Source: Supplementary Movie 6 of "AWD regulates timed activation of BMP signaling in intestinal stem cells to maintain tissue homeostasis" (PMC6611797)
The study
The authors work on intestinal stem cells (ISCs) of the adult female Drosophila midgut, which divide after gut damage and later return to rest. They study how the BMP type I receptor Thickveins (Tkv) is controlled in these cells after oral infection with the bacterium Ecc15, using fixed tissue, flow cytometry and live imaging.

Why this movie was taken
It is one of a set comparing ISCs with normal, raised or reduced levels of AWD, a nucleoside diphosphate kinase, with or without infection. Here ISCs co-express awd RNAi (knockdown) and Tkv-GFP for 6 days; flies were fed Ecc15 for 20 h before dissection. Green: overexpressed Tkv-GFP, driven only in ISCs. Red: LysoTracker Red, a dye for acidic compartments, used to mark lysosomes throughout the tissue. The gut was imaged ex vivo in agarose and culture medium on a confocal microscope (40x objective), one frame every 30 s for about 30 min. Single panel; clock in minutes:seconds. No scale bar is given.

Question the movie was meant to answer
How is Tkv-GFP distributed within an awd-knockdown ISC after infection, how does this change over time, and how does it relate to lysosomes?

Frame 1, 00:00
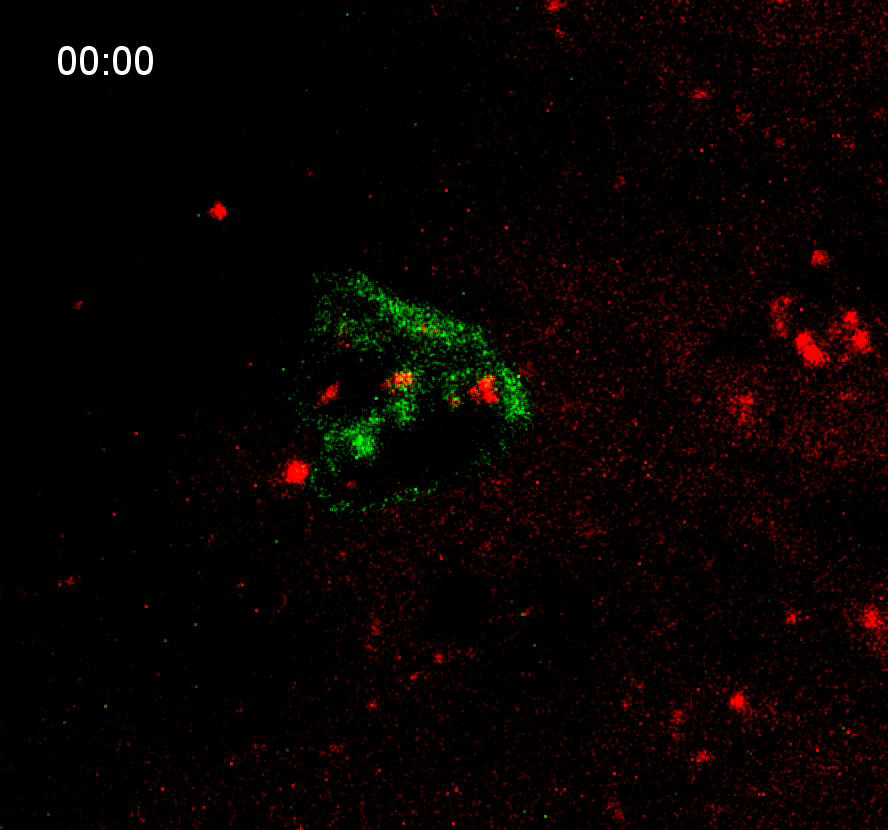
The filmed cell is an intestinal stem cell in the adult midgut, a small basal cell among the enterocytes it helps replace. From other work, infection drives ISCs to divide, and BMP signalling later helps return them to rest. BMP ligand binds Tkv with a type II receptor, and the active complex phosphorylates the Smad protein Mad. Endocytosis can carry Tkv into signalling endosomes or on to lysosomes for degradation. AWD is thought to supply GTP to dynamin, which cuts endocytic vesicles free (PMC10713741); in Notch trafficking it acts after that cut, at Rab5 early endosomes (PMC3937027). Knockdown could therefore hold Tkv at the surface or in early endosomes.

At 20 h of infection, Tkv-GFP lies in a broad band along one edge, a thinner rim elsewhere, and inner patches that could be secretory membrane, expected with overexpression, or endocytosed receptor. The large oval space without signal is probably the nucleus. A smaller dark space with a faint rim lies across the inner patches from it, so a second labelled cell is possible. Several acidic compartments, probably lysosomes, sit inside the outline; one partly overlaps Tkv-GFP, while others mostly lie beside it. Since acid can quench GFP, overlap may underestimate delivery. Surrounding cells contain lysosomes but no Tkv-GFP, as the ISC-restricted driver predicts.

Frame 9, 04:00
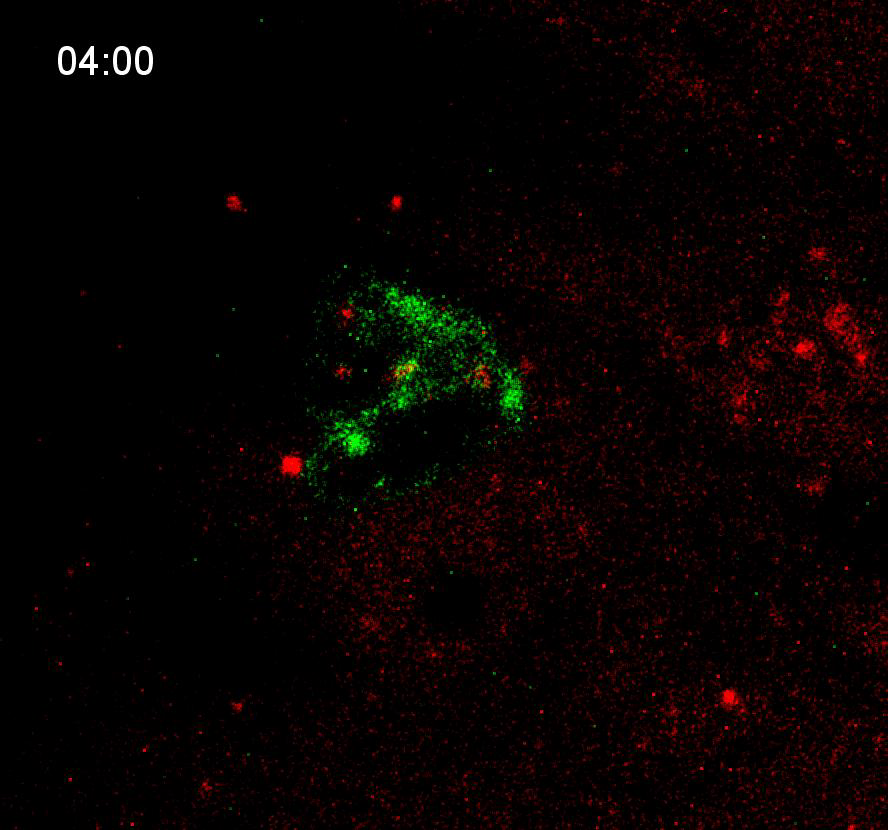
Over these four minutes the ISC keeps Tkv-GFP in the same places: the broad band, the thin rim and the inner patches all persist, and no discrete Tkv-GFP vesicle can be followed from the edge inward. Receptor does concentrate locally, forming a dense patch at the corner where the band meets the rim by 03:00. That could be clustered surface receptor or endosomes held just beneath it. The pattern fits slow entry when AWD is low, but frames 30 s apart could miss small, fast carriers, and a steady pattern could also hide balanced delivery and uptake.

The central lysosome stays partly overlapped by Tkv-GFP throughout, so this is a lasting association rather than a chance crossing. Some receptor has probably reached, or sits against, this acidic compartment despite the knockdown, perhaps through residual AWD or direct sorting from the secretory pathway. The lysosome near the band loses about half its LysoTracker signal, and the brightest lysosomes of a neighbouring enterocyte dim by about a third, so focus, bleaching or dye loss is as likely as de-acidification. The enterocyte beside the ISC begins to take on faint diffuse LysoTracker.

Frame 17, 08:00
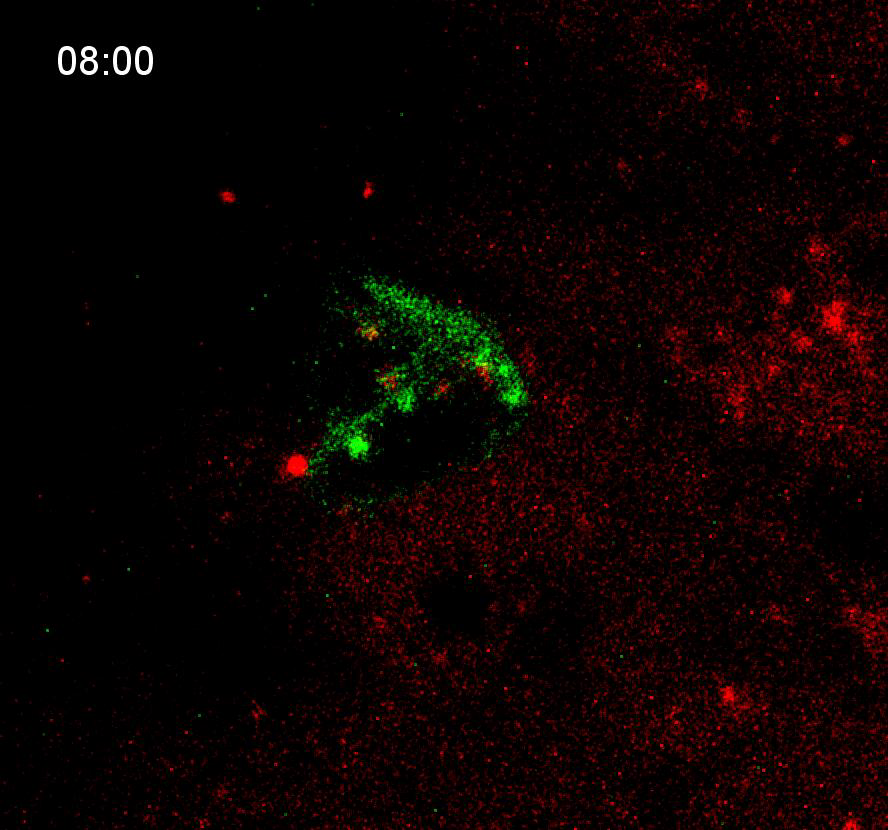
The awd-depleted ISC still holds most Tkv-GFP at its periphery, and none is seen streaming inward, while its lysosomes change position inside an otherwise stable cell. This is consistent with limited uptake but does not measure it. A second dense receptor patch forms in the band from about 06:00, beside the band lysosome, which overlaps Tkv-GFP at 05:30 to 06:30, separates at 07:00 and partly overlaps again by 08:00. That lysosome also stays acidic, so its earlier dimming was not lasting.

In the cytoplasm away from the presumed nucleus, an acidic compartment shows Tkv-GFP overlap at 07:30 and 08:00. The receptor-free lysosome seen near there at 04:00 is still separate at 07:30, so this is probably another body, either moved from the smaller dark space or come into the plane. The central lysosome's overlap rises and falls, and by 08:00 its acidic signal lies mostly beside the Tkv-GFP, so apposition seems at least as likely as receptor inside it. The innermost Tkv-GFP patch is a compact spot without LysoTracker, possibly secretory or endosomal.

The adjacent enterocyte's diffuse LysoTracker has more than doubled since 00:00, while the ISC's presumed nucleus stays dark.

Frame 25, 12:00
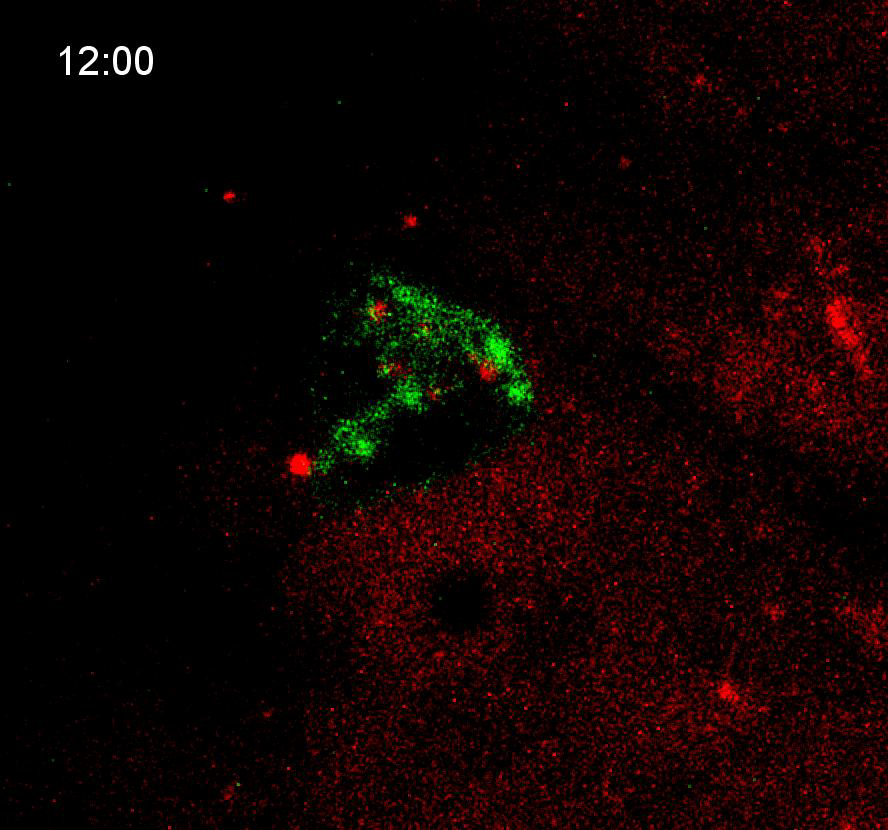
The awd-depleted ISC still keeps most of its Tkv-GFP in the peripheral band, while its lysosomes meet the receptor without steadily accumulating it. The acidic compartment that overlapped Tkv-GFP at 08:00 shifts a short way toward the band and by 12:00 shows mainly LysoTracker, with receptor at its edge. That weakens the case for a growing receptor load, though acid quenching or degradation of delivered Tkv-GFP would look similar. The central lysosome regains overlap around 08:30 to 09:30, then shows less as it moves off the inner patches, so its association remains variable.

The band now holds two persistent dense Tkv-GFP patches, one at the corner and one, brightest at 12:00, right beside a lysosome that stays largely separate from it. They could be clustered surface receptor or stalled endocytic membrane, as expected if dynamin lacks GTP, or a membrane fold. The innermost, LysoTracker-free pool is somewhat less compact at 12:00. No receptor carrier is seen leaving the band.

The enterocyte beside the ISC nearly doubles its diffuse LysoTracker over these four minutes, so its cytoplasm now stands out from the unstained ISC.

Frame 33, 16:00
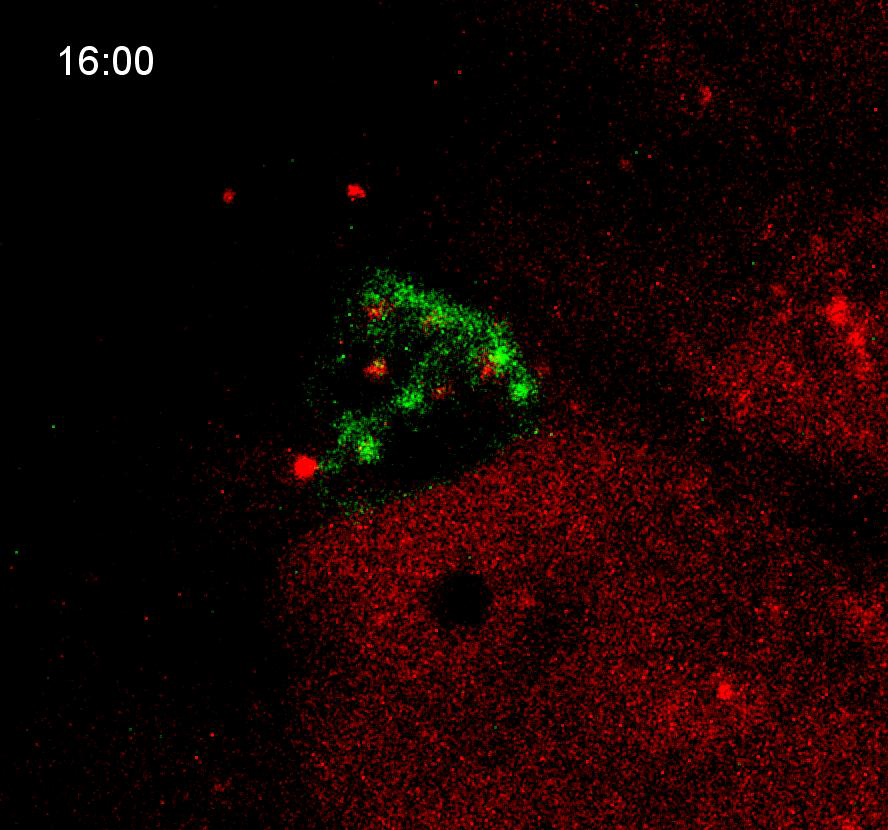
The awd-depleted ISC still shows no net inward shift of Tkv-GFP: the band with its two dense patches, the thin rim and the inner patches hold their places. Those inner patches barely travel while nearby lysosomes move, so they are probably secretory membrane, slow endosomes or a cell boundary rather than carriers in transit. Receptor thins on the side of them facing the smaller dark space, which widens.

The central lysosome has moved off the inner patches and now sits apart in that dark space. Its Tkv-GFP overlap is clear at 12:30 and 13:30, weak around 14:00 to 14:30, and back by 15:30. Because almost no Tkv-GFP surrounds it, a small receptor pool is probably on or in this compartment and moved with it, so some delivery may persist despite the knockdown. The lysosome beside the band overlaps the dense patch around 12:30 and 13:30 but does not visibly fill with receptor.

The adjacent enterocyte's diffuse LysoTracker rises by about two thirds, and a second enterocyte now follows. The ISC and more distant tissue stay level, so a whole-field focus or gain change is unlikely; dye entry, lysosomal leak or a more acidic cytosol are possible. Outside the ISC, one acidic organelle jumps away between 13:00 and 13:30.

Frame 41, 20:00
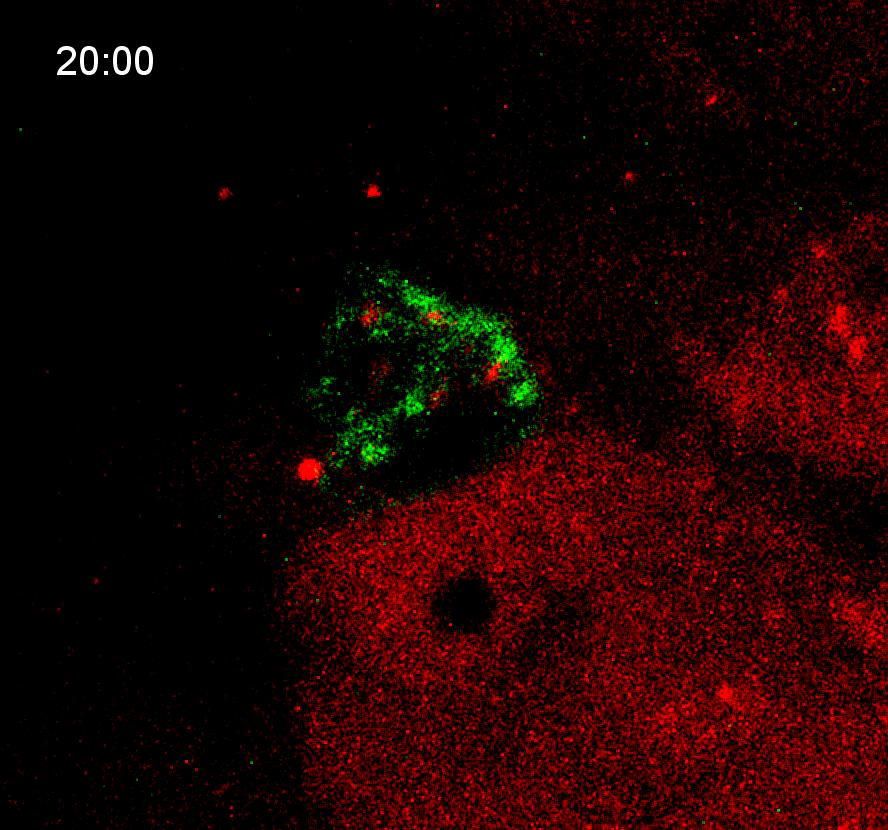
The awd-depleted ISC still holds Tkv-GFP mainly in its peripheral band and inner patches, with no visible carrier leaving the edge, so trafficking still gives no net inward shift.

The isolated lysosome keeps overlapping Tkv-GFP from 16:00 through about 19:00, with several times more receptor signal than the dark space around it, a steadier association than before. This strengthens the case that some receptor sits on or in it, perhaps through residual endocytosis or biosynthetic sorting. A small acidic body lies just beside it at 18:30, possibly a neighbouring vesicle or a piece of the same compartment. By 19:30 the lysosome is dimmer and looser, and at 20:00 both signals are nearly gone there. Losing both together fits the organelle leaving the focal plane better than degradation of receptor alone.

Other ISC lysosomes remain acidic. The one beside the dense band patch still abuts Tkv-GFP without filling, while another within the band, visible on and off, is clear and overlaps receptor at 17:00 and again at 20:00.

The enterocytes' diffuse LysoTracker keeps climbing, by about a third in each, still without any matching rise in the ISC's presumed nucleus.

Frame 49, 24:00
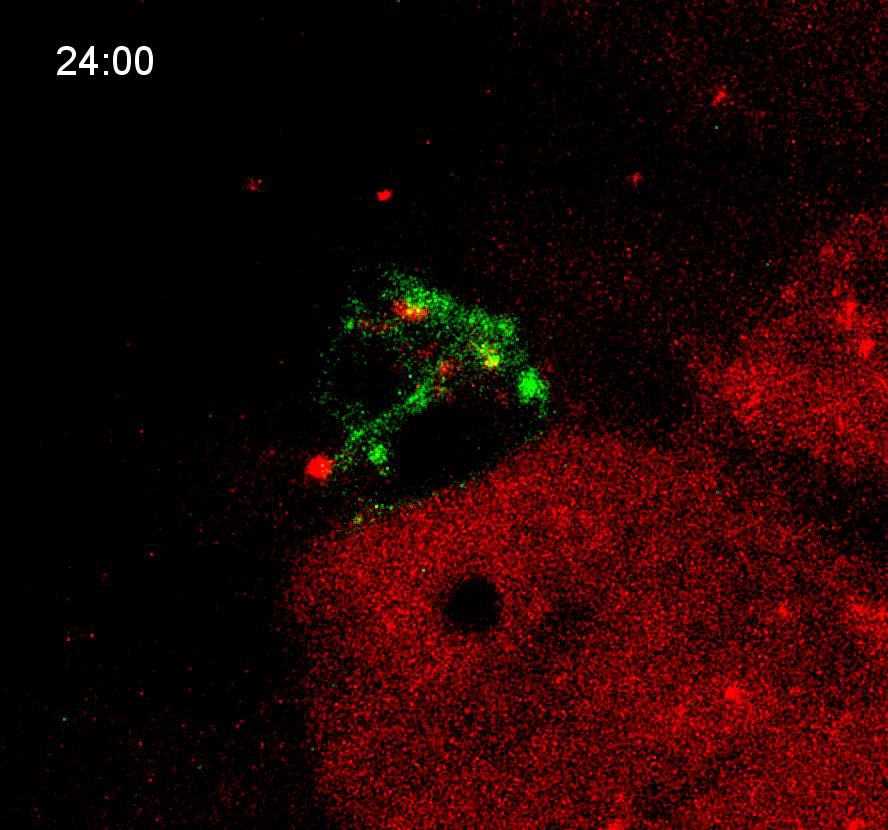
The awd-depleted ISC still retains most Tkv-GFP at its periphery, but two band lysosomes now coincide with receptor more strongly. The one beside the dense patch, which had mostly abutted Tkv-GFP, overlaps it from about 22:30, and by 24:00 a compact doubly labelled spot lies just inside the patch. Some receptor has probably docked with or entered this compartment, though one optical plane cannot separate fusion from stacking. A second lysosome in the band overlaps most clearly around 21:30 to 22:00, then less steadily. Across the cell, more LysoTracker-positive area is visible than before, but the share overlapping receptor has not risen, so extra contact may simply follow from more visible lysosome. Neither encounter visibly depletes the band.

The isolated lysosome returns at 20:30 with weak Tkv-GFP that is clearer by 21:30, so its loss at 20:00 was brief and probably focal, not loss of acidity.

The inner Tkv-GFP, already a line toward the tip earlier, now stands out as a continuous thin strand along the presumed nucleus, with a compact spot beside it. The strand could be secretory membrane, a fold, or a boundary with an adjoining labelled cell, so not all "inner" receptor need be intracellular. Enterocyte LysoTracker continues to rise, more slowly in the nearer cell.

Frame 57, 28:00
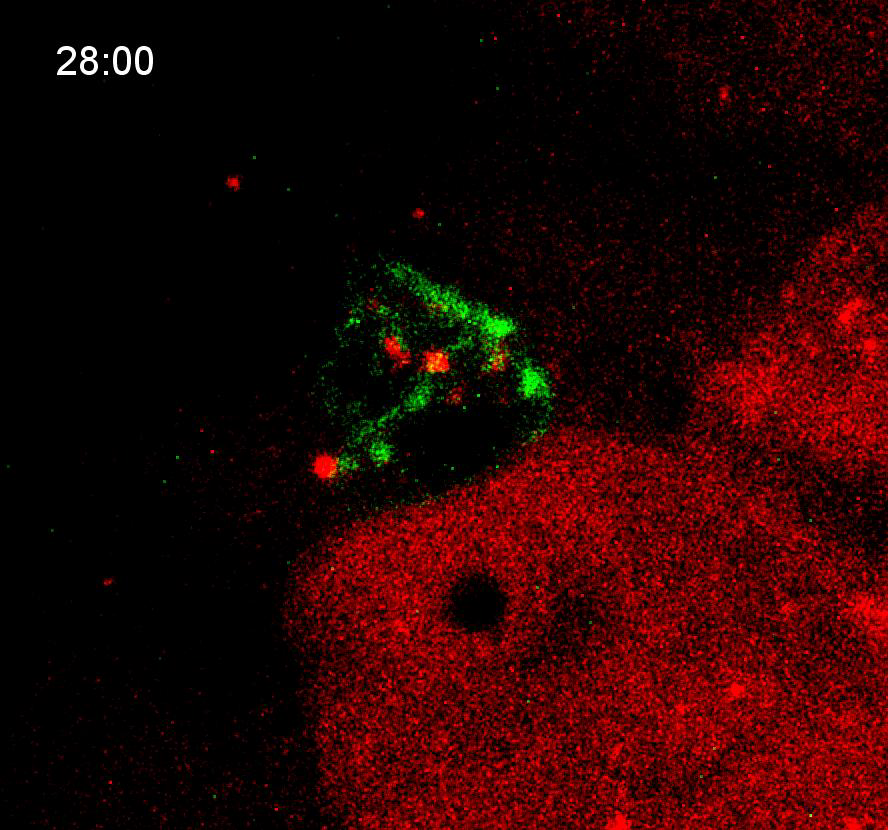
The awd-depleted ISC rearranges its lysosomes over these minutes without a matching bulk movement of Tkv-GFP. The compact doubly labelled spot beside the dense patch loosens from 24:30, but part of it still overlaps receptor through 28:00, so it looks like prolonged docking or partial entry, or stacking in depth. From 25:00 acidic compartments line up where the inner strand meets the band, forming a nearly continuous row through about 26:30, and a second elongated acidic body lies along the band around 25:00. By 27:30 to 28:00 these give way to distinct bodies, the brightest near the top of the strand and overlapping Tkv-GFP. This could be clustering, fusion or tubule remodelling, or lysosomes crossing the focal plane. The ISC now shows about twice the LysoTracker-positive area it had in the first minutes, either more acidic compartment, more dye or a new plane.

Receptor in the band regroups: the patch that carried the doubly labelled spot disperses by 26:00, a dense patch stands at the outer edge from 27:30, and the older corner patch persists. The band looks narrower by 28:00, but no carrier is seen leaving. Most receptor remains peripheral, consistent with impaired uptake, while continuing overlap suggests that lysosomal access is not wholly blocked. Both enterocytes brighten further.

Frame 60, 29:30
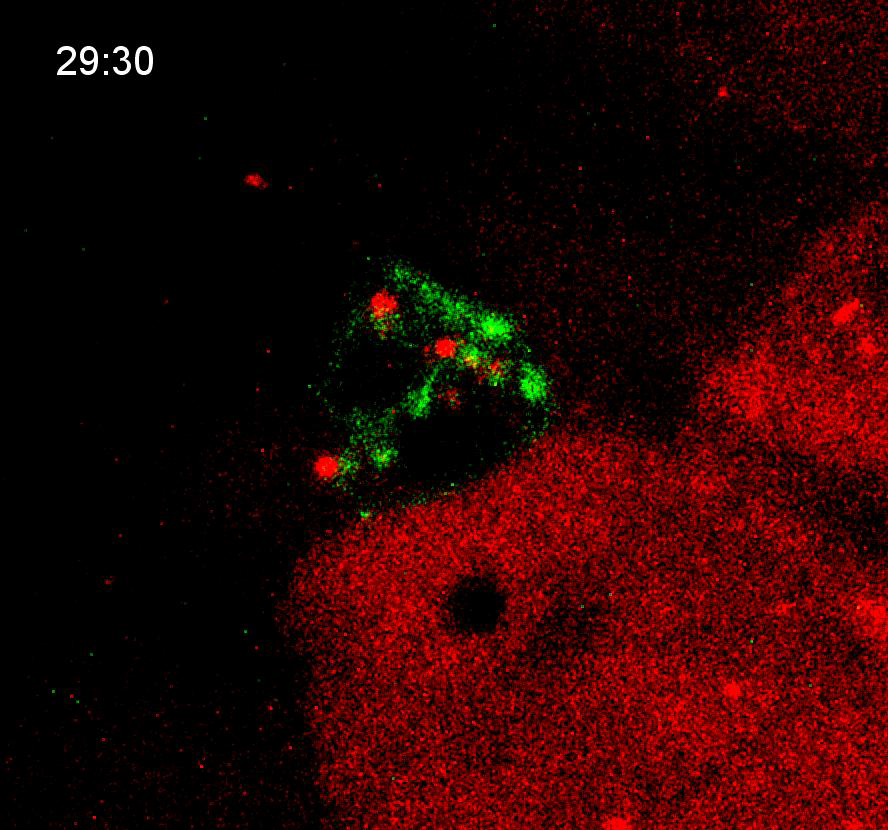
The awd-depleted ISC ends the movie with most Tkv-GFP still peripheral, while its lysosomes keep making and breaking contact with smaller receptor pools. The bright lysosome at the top of the strand overlaps Tkv-GFP at 28:00, appears elongated or paired at 28:30, then rounds up with little receptor by 29:30. A compact Tkv-GFP spot with some LysoTracker emerges beside it, toward the band, from 29:00. It could have separated from that lysosome or entered the plane. Another lysosome shifts away from the strand toward the ISC's edge, with receptor on one side only.

Both dense patches persist and the band keeps nearly the same width, so there is no sign of receptor spreading back inward. Signal-free spaces lie on both sides of the strand, as they did in less distinct form from the start, making a boundary between two labelled cells, perhaps recent sisters, plausible; the "single ISC" assumption is therefore uncertain.

The adjacent enterocyte is still brightening and now carries about twelve times its starting diffuse LysoTracker, so this change never levelled off. Over 30 minutes, persistent peripheral receptor fits impaired uptake with limited lysosomal access, but demonstrating an AWD requirement needs the control movies.

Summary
Tkv reaches the stem cell surface through the secretory pathway. Endocytosis can then route it to signalling endosomes or lysosomes, which can set how strongly the cell hears BMP. AWD is thought to supply GTP to dynamin for vesicle scission (PMC10713741), though in Notch trafficking it acts later, at early endosomes (PMC3937027). In this awd-depleted, infected ISC, Tkv-GFP stayed mainly in a broad peripheral band and thin rim from 00:00 to 29:30, with smaller inner patches and no net inward shift or followable carrier. Dense receptor patches formed in the band, at its corner by 03:00 and beside a lysosome from about 06:00. Lysosomes moved and repeatedly met receptor. The central one overlapped it variably, moved off the inner patches by about 12:30, and still carried some receptor while isolated, steadily from 16:00 to 19:00; both signals dropped out at 20:00 and returned from 20:30. A doubly labelled spot beside the band at 24:00 loosened but stayed partly overlapped. Acidic bodies formed rows around 25:00 to 26:30, as the ISC's visible LysoTracker-positive area roughly doubled. Meanwhile the adjacent enterocyte's diffuse LysoTracker rose about twelvefold, the largest change in the field.

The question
The movie answers this partly. Tkv-GFP distribution is clear: mostly peripheral, with a minor inner pool, and little net change (00:00, 16:00, 29:30). Its relation to lysosomes is limited and changeable: roughly half or less of the lysosomal area overlaps receptor at any time, only modestly above chance, and several lysosomes carry little receptor at 29:30. The isolated lysosome is the best case for receptor on or in an acidic compartment. In the companion movie of an infected ISC with normal AWD, Tkv-GFP instead forms compact puncta, two of which travel with LysoTracker until about 17:30 and then mostly lose GFP while staying acidic. The contrast fits reduced uptake or stalled early trafficking with some residual lysosomal access, but rests on single movies. Uptake is not measured: one plane cannot separate fusion from stacking, acid may quench GFP, 30 s intervals may miss small carriers, and overexpression feeds the secretory pool. More cells are needed.

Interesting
First, the enterocyte next to the ISC gains diffuse LysoTracker continuously from the first minutes to 29:30, passing half its final level at about 14:00, and a second follows, while the ISC's presumed nucleus and distant tissue do not. In three companion movies this diffuse signal is present from the start and falls, so the rise is particular to this explant. The cause is uncertain: late dye entry, leaky lysosomes, acidifying cytosol or damage. The nearer cell shows few bright lysosomes, so leak from these alone seems insufficient. Galectin puncta, a viability dye, a cytosolic pH sensor and lower laser dose would discriminate.

Second, the Tkv-GFP strand between two signal-free spaces, partly visible from the start and sharp by 24:00, may be the contact between two labelled cells, perhaps sisters sharing receptor-rich membrane. Confidence is moderate; secretory membrane remains possible. A membrane marker, nuclear stain and z-stacks would decide, with Delta staining for identity.

Third, a bright acidic body stays at the ISC's tip from 00:00 to 29:30, shifting with the cell but gaining little Tkv-GFP, while other lysosomes move. It may be anchored, or belong to an adjoining cell; ownership is unclear. ISC-only LAMP labelling and z-stacks would test this.

